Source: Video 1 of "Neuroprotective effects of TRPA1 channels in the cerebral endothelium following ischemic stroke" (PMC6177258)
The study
The authors ask whether TRPA1, a calcium-permeable channel in the endothelial cells lining brain arteries, responds to low oxygen and to oxidation products, and whether it matters for artery diameter and stroke damage. They use calcium imaging, pressurised arteries and a mouse stroke model.

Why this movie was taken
It is part of introducing a new mouse line, Tek:Gcamp6f, made to express the fast calcium sensor GCaMP6f (brighter when calcium rises) in endothelial cells. A pial artery was cut open lengthwise and pinned flat, endothelium facing up, in warm (37°C) saline with normal oxygen (21% O2). No TRPA1 activator, calcium chelator (EGTA-AM) or store blocker (CPA) was added. Single greyscale panel, 60x objective; the methods give a field of 512 × 512 pixels at 0.27 µm each (about 138 µm across) and 30–55 frames per second. The printed clock runs from 00:00 to 00:29, apparently seconds. No scale bar.

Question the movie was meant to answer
What does the sensor signal look like in these cells without stimulation, and does it change over time or differ between cells and places within them?

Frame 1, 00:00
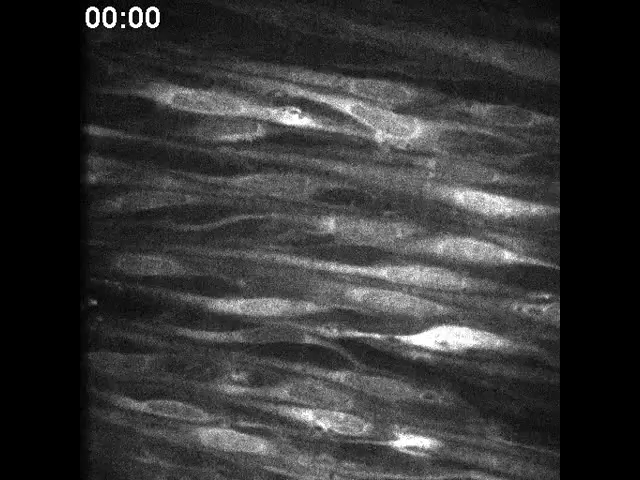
The endothelium lining this pial artery is a single layer of thin cells, stretched along the direction blood used to flow, as the parallel spindle shapes show. In other arteries, endothelial calcium rises when IP3 receptors release it from the ER or when membrane channels such as TRPA1 admit it. Local rises can open calcium-activated potassium channels, and the resulting hyperpolarisation, passed to smooth muscle partly through contacts crossing the elastic lamina, relaxes the vessel. Calcium also stimulates nitric oxide synthase. Here the artery is cut open, without flow or pressure, and no drug is added, so the recording asks what the cells do on their own.

GCaMP6f reports from many cells, but unequally: a few somata are intense while neighbours are barely above background. Several cells show an oval nucleus dimmer than its rim, as expected for a mainly cytosolic sensor; in others the signal fills the thick central region, perhaps because sensor has entered the nucleus or cytoplasm overlies it. The brightest cells may have high calcium, but more sensor, greater thickness or better focus would look the same, and damage from opening the vessel could also raise calcium. One frame gives only this uneven starting state; changes within each cell must reveal calcium activity.

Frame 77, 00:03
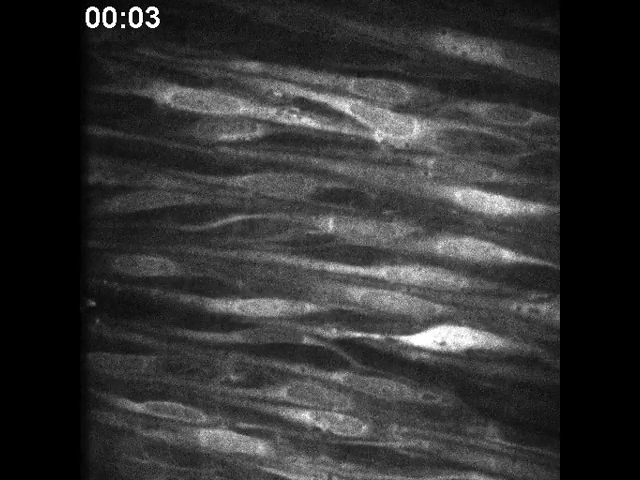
The endothelial cells are producing brief, local calcium rises with no added stimulus. The intense patch near the lower edge of the sheet loses about half its extra signal in a second and most of it by 00:02. A bright patch in an upper cell, in contrast, takes some four seconds to fade, so calcium is cleared, or stops entering, at different rates in different cells. Meanwhile a thin cell flares along more than 20 µm at 00:00 and fades by 00:02, and cytoplasm just below an upper cell's nucleus flares at about 00:01. Another cell brightens for over a second around 00:02, and at 00:03 a compact focus ignites in a previously dim upper cell. Within roughly half a second that focus becomes a weaker, wider glow along the cell, as expected if calcium and calcium-bound GCaMP6f diffuse from a source while pumps clear the calcium.

Adjacent cells mostly stay steady, so each site appears to fire independently rather than as part of a spreading wave. The foci are several micrometres wide, which probably favours clustered IP3 receptors releasing ER calcium over one channel opening, but channel influx could start or amplify them.

The most intense spindle-shaped cell barely changes, but its signal sits near the top of the displayed range, so a further rise there could not be seen.

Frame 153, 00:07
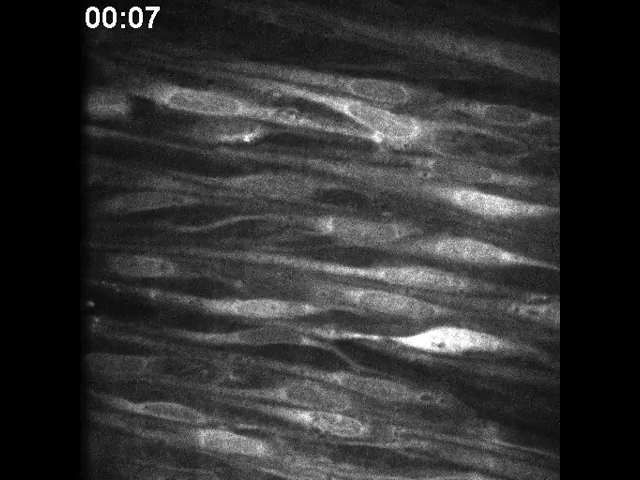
The endothelium keeps producing brief calcium events confined to part of a cell, and two touching cells now fire almost together. The diffuse glow left in the far upper cell at 00:03 has largely faded by 00:04, completing that transient. At 00:05 a small focus lights in a thin cell; about 0.2 s later GCaMP6f ignites some 6 µm away in the cell alongside, then fills the cytoplasm beside its nucleus. Calcium or IP3 could pass through gap junctions, but one near-coincident pair cannot separate coupling from chance. A third cell, well away, flares at one pole of its nucleus at the same moment with quiet cells between, which favours coincidence there and gives no visible wave.

Both larger flares are nearly gone half a second to a second later. The nucleus beside the flaring pole brightens by only about a fifth, slightly late, and the other does not change, so pumps and buffers probably limit the spread. Thick perinuclear cytoplasm is often rich in ER, which fits release through IP3 receptors, although influx through the membrane cannot be excluded.

By 00:07 these sites are quiet, while cytoplasm below the upper-cell nucleus that flared around 00:01 is lit again, as is a broader patch at the edge of the field.

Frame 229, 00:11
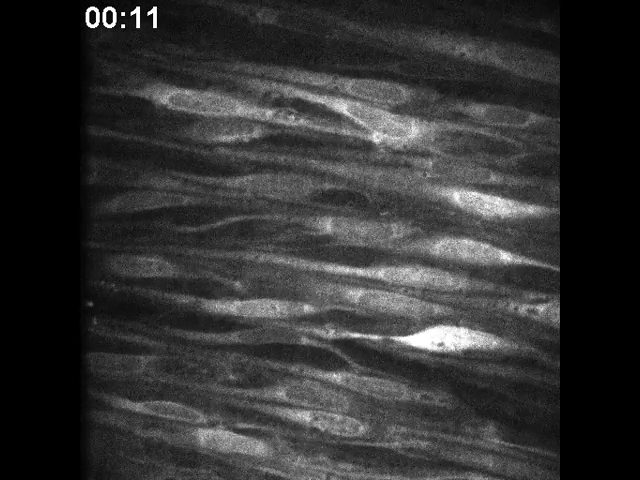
The endothelial cells keep firing local calcium events, and two sites now prove to be repeat firers. The focus below a nucleus, already lit at 00:07, strengthens at 00:08 and is nearly gone by 00:09, so calcium release or entry there probably continues for about a second. By contrast, a cell at the edge of the field flares intensely late in 00:08 and leaves only a weak glow about half a second later; its source may lie out of view. Around 00:10 another cell flares at one nuclear pole and along the process leading from it, then dims to near baseline by 00:11.

The small spot in the thin cell that fired at 00:05 lights again at 00:08, flickers, peaks late in 00:09 and fades only by about 00:12. This points to a fixed site that can refire and stay active for over two seconds, such as an IP3 receptor cluster or a group of membrane channels. In intact rat mesenteric endothelium, single sites also fire repeatedly with varying size, and those events come from IP3 receptors [PMC6341391]. The cell alongside, which fired just after this spot at 00:05, now stays at baseline, so the spot does not reliably trigger its neighbour. There is still no visible intercellular wave.

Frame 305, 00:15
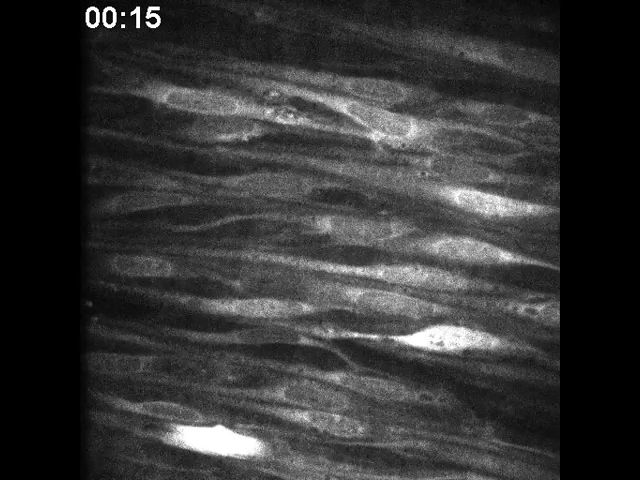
One endothelial cell near the lower edge now produces a much larger calcium event than the brief foci. The preceding three seconds hold mainly smaller ones: a spot at the shoulder of the brightest spindle cell flashes for about half a second at 00:11, and the site below the upper-cell nucleus refires weakly around 00:12 and 00:13. At 00:14 GCaMP6f ignites at one corner of the lower cell's thick central region. The signal grows from about 7 to 27 µm in 0.7 s, including where the nucleus should lie. Earlier foci weakened as they widened, but this one spreads while staying intense. That probably means continuing release, with calcium recruiting further IP3 receptors along the ER, although channel influx could trigger or sustain it. Such partial waves are the commonest spontaneous event in rat mesenteric endothelium [PMC6341391]. A large initial release spreading by diffusion remains possible, because the saturated signal hides any gradient.

Neighbouring cells stay at baseline, so even this event does not visibly cross to them. In a distant upper cell, the region that fired at 00:03 fires again at 00:14 and has nearly faded by 00:15; the shared timing again suggests coincidence.

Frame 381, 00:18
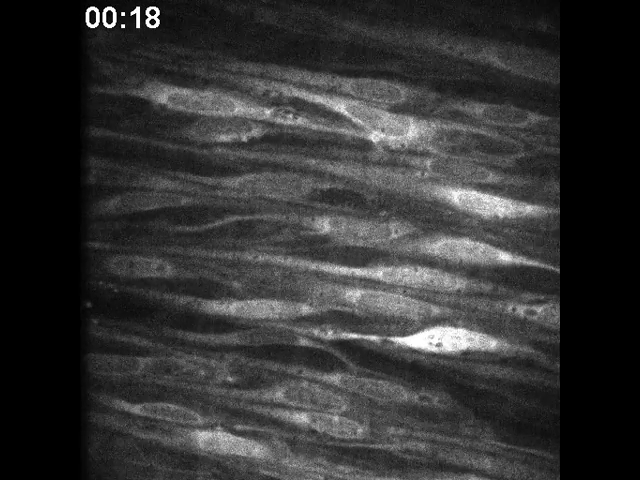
The endothelial cell that produced the large event is now clearing its calcium slowly, and a second, smaller release interrupts the recovery. GCaMP6f loses its saturated brightness within about a second of 00:15, then brightens again around 00:17 at the same corner where the event began, while the rest of the thick region merely holds level. By 00:18 only a glow remains. GCaMP6f lets go of calcium in well under 0.1 s at 37°C in vitro [PMC5138832], so the sensor alone cannot explain a decay of over three seconds. The initiating site probably reopened while pumps returning calcium to the ER and expelling it were still working against a large load.

A dim cell nearby shows another pattern: small puncta appear around 00:17, sharpen at 00:18 at several separate sites, then weaken within half a second without filling the cell. These probably reflect small clusters of channels, on the ER or plasma membrane, too weak to recruit wider release. Higher up, the spot below a nucleus that fired strongly at 00:08 flashes again, more weakly and more narrowly, late in 00:15 and at 00:17, so release there varies from firing to firing. Immediate neighbours of the large event remain steady throughout its decay.

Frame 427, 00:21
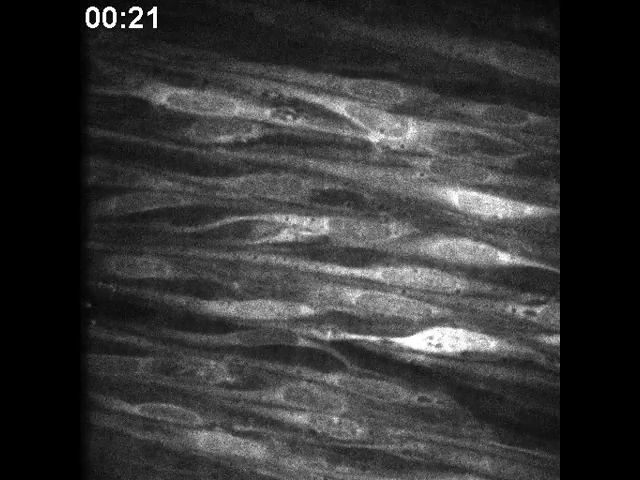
An endothelial cell near the middle of the sheet now starts a calcium event that fills the cytoplasm on one side of a nucleus. Late in 00:20 GCaMP6f brightens in a branched pattern with intense spots and along the cell's thin process. By 00:21 the signal is more even over about 20 µm, consistent with diffusion from several sites or regenerative IP3-receptor release; influx could also contribute. Small dark spots within it are probably organelles that exclude the sensor. The signal stops sharply at the nuclear region, so the envelope may delay entry, unless this is a border between overlapping cells.

Before this, a focus at another cell's nuclear pole flares at 00:19 and fades within about half a second. A patch bordering the brightest spindle cell flares at 00:20 and takes more than a second to fade. At 00:21 a cell cut off by the edge of the field also lights abruptly. The cell with the large event returns to about its earlier level by 00:21, so the whole episode, second release included, lasts roughly six to seven seconds. Most firing cells are separated by quiet ones, again without a visible wave.

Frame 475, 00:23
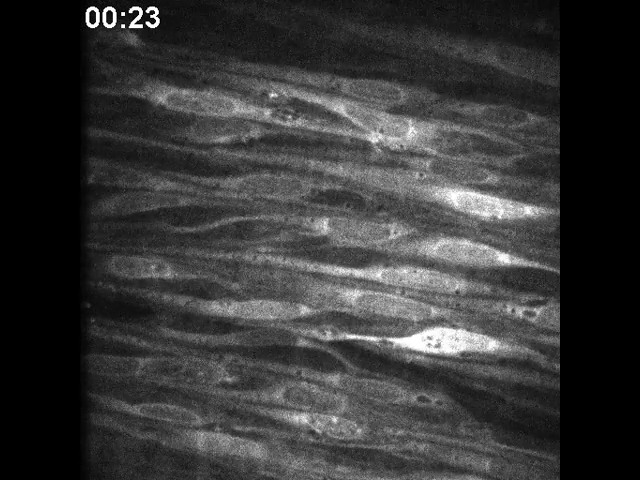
One endothelial cell now turns a small calcium focus into a much larger event, then clears it quickly. At 00:22 GCaMP6f ignites in a small spot within a nuclear outline. Within about half a second it covers roughly 17 µm and stays intense, which suggests regenerative release, probably IP3 receptors recruiting neighbours, in ER above, below or around the nucleus, though influx could trigger it. Another half second later most of the signal has gone, far faster than after the large event at 00:15. Its load was probably smaller, and no comparable second release interrupts its recovery.

As it fades, a cell some 65 µm away flares beside and partly over its nucleus, dimming to a weak residue by 00:23. This is the nuclear pole that flared at 00:05, so the same region can fire again some 17 seconds later at similar strength. The cells between stay steady, so no visible wave links the two. The mid-sheet event from 00:21 subsides within about a second. The bright spot left at the nuclear border was there before the event, so it is more likely thicker or sensor-rich cytoplasm than lingering release. In an upper cell a small focus flashes at 00:22 and lights again by 00:23.

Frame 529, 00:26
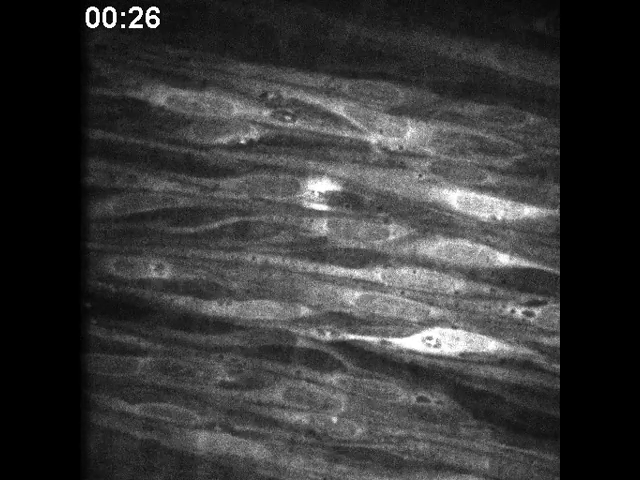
The endothelium is still firing isolated calcium events, and a strong one has just begun in a cell near the middle of the sheet. GCaMP6f first brightens at a point by one pole of a dim nucleus, and about 0.2 s later, by 00:26, flares over about 10 µm, wrapping both sides of it. The rest of the nucleus stays dark, so calcium has probably risen in the perinuclear cytoplasm, where IP3 receptors on the ER are a likely source, although influx remains possible.

Before this, the upper-cell focus from 00:23 strengthens and is gone by about 00:25, and a thin cell flashes for less than half a second just before 00:24. At 00:25 the site below the upper-cell nucleus, active at 00:01, 00:08 and several times between 00:12 and 00:17, fires strongly again; the signal spreads along the nuclear edge, then weakens by 00:26. After some eight quieter seconds its response has grown again, as expected if the ER had time to refill, though a change in channel opening would look the same. The spot where the 00:22 event began also brightens weakly around 00:25 without spreading, so the same site can give a small or a large event. The cells between these sites stay steady, again without a visible wave.

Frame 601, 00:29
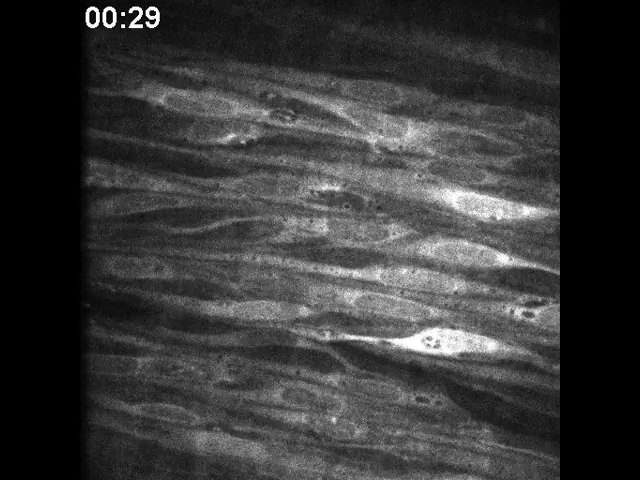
Two endothelial cells fire twice within this interval from the same regions, so the release or entry machinery there recovers within about two to three seconds. The mid-sheet event from 00:26 fades within about a second; near 00:29 GCaMP6f brightens again, more weakly, around the same nuclear pole. A cell cut off by the field edge, which also flared at 00:08, ignites late in 00:26 in the cytoplasm beside its nucleus. Within about 0.2 s the signal covers the nuclear region, which then dims more slowly than the first flash. The cell refires at 00:29 from the same corner, less extensively. IP3 receptors recovering while the ER refills would explain the pause and smaller second events, but repeated channel influx is possible too. The cells between these two stay steady, so their similar timing shows no visible wave.

The small spot in the thin cell, active at 00:05 and from 00:08 to 00:11, fires once more at 00:27, and again the cell alongside does not follow. A thin upper cell and a small focus near the lower edge also flash briefly. The recording ends with unstimulated endothelium still producing local, asynchronous calcium events of varied size, many from sites that fire repeatedly, whose source remains unresolved without blockers.

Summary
The endothelium of this opened pial artery produces calcium events without added stimulus, flow or pressure. Calcium probably enters the cytosol through clustered IP3 receptors on the ER, through membrane channels, or both; pumps and buffers then restore baseline. In other arteries, such events can drive relaxation through calcium-activated potassium channels, but diameter is not measured here.

From 00:00 to 00:11, GCaMP6f reports brief foci, often beside nuclei, most fading within one to two seconds. Around 00:14–00:15 one cell's signal spreads from a corner to about 27 µm while staying intense, suggesting regenerative release; a smaller second release at that corner around 00:17 delays recovery until about 00:21. A mid-sheet cell fills one side of its cytoplasm around 00:20–00:21, and at 00:22 a small focus grows to about 17 µm but clears within about a second. Several sites fire repeatedly, including two that fire twice between 00:26 and 00:29. No intercellular wave is visible: among 55 clear events, nearby sites fire within half a second of each other about as often as shuffled timing predicts (4 pairs, 3.9 expected).

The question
The movie answers this clearly for the spatial and temporal pattern, but only partly for its cause. Unstimulated cells show uneven steady GCaMP6f fluorescence with local, asynchronous transients on top. Two patches bright at 00:00 have faded by 00:07, when a focus below a nucleus is lit instead; by 00:18 that focus is quiet. At 00:29 the pole of a dim nucleus is lit, though it was quiet at 00:23. Events differ in extent, from puncta (00:18) to much of a cell (00:15). Steady brightness may reflect sensor amount, cell thickness or focus, and the brightest spindle cell is too near the display ceiling to reveal further rises. In the same study's recordings of other cerebral arteries with EGTA-AM and CPA, clear events are fewer (14 and 11, against about 60 here in 30 s) and none spreads as far as the largest here. That fits a role for ER stores in the large events, but EGTA itself limits spread and the arteries differ. The source, including any TRPA1 contribution, therefore stays open, and damage from opening the artery may contribute.

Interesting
Cytoplasm below an upper cell's nucleus fires strongly at about 00:01, 00:08 and 00:25 and more weakly several times between 00:12 and 00:17, so it is a lasting hotspot, perhaps where ER meets a contact with smooth muscle. I am confident that the region refires, but not what anchors it there. In rat mesenteric arteries, spontaneous events also recur at fixed sites and start preferentially near smooth-muscle contacts [PMC6341391]. Staining for IP3 receptors, TRPA1 and holes in the elastic lamina would test this.

At 00:05 two touching cells light about 0.2 s apart at points some 6 µm from each other. Gap-junction coupling is possible, but the first spot fires again at 00:08–00:11 and 00:27 without its neighbour following, so chance is more likely. Longer recordings with and without a gap-junction blocker would decide.

Dark round inclusions, already faintly visible at 00:00, become more obvious in the bright spindle cell and in a cell at the field edge by 00:23–00:29. Similar small dots sharpen in many other cells while the sheet drifts slowly, so a focus shift revealing existing organelles is likely; vacuoles forming under stress or light exposure cannot be excluded. Z-stacks with membrane and lysosome dyes, at varied laser power, would distinguish these.

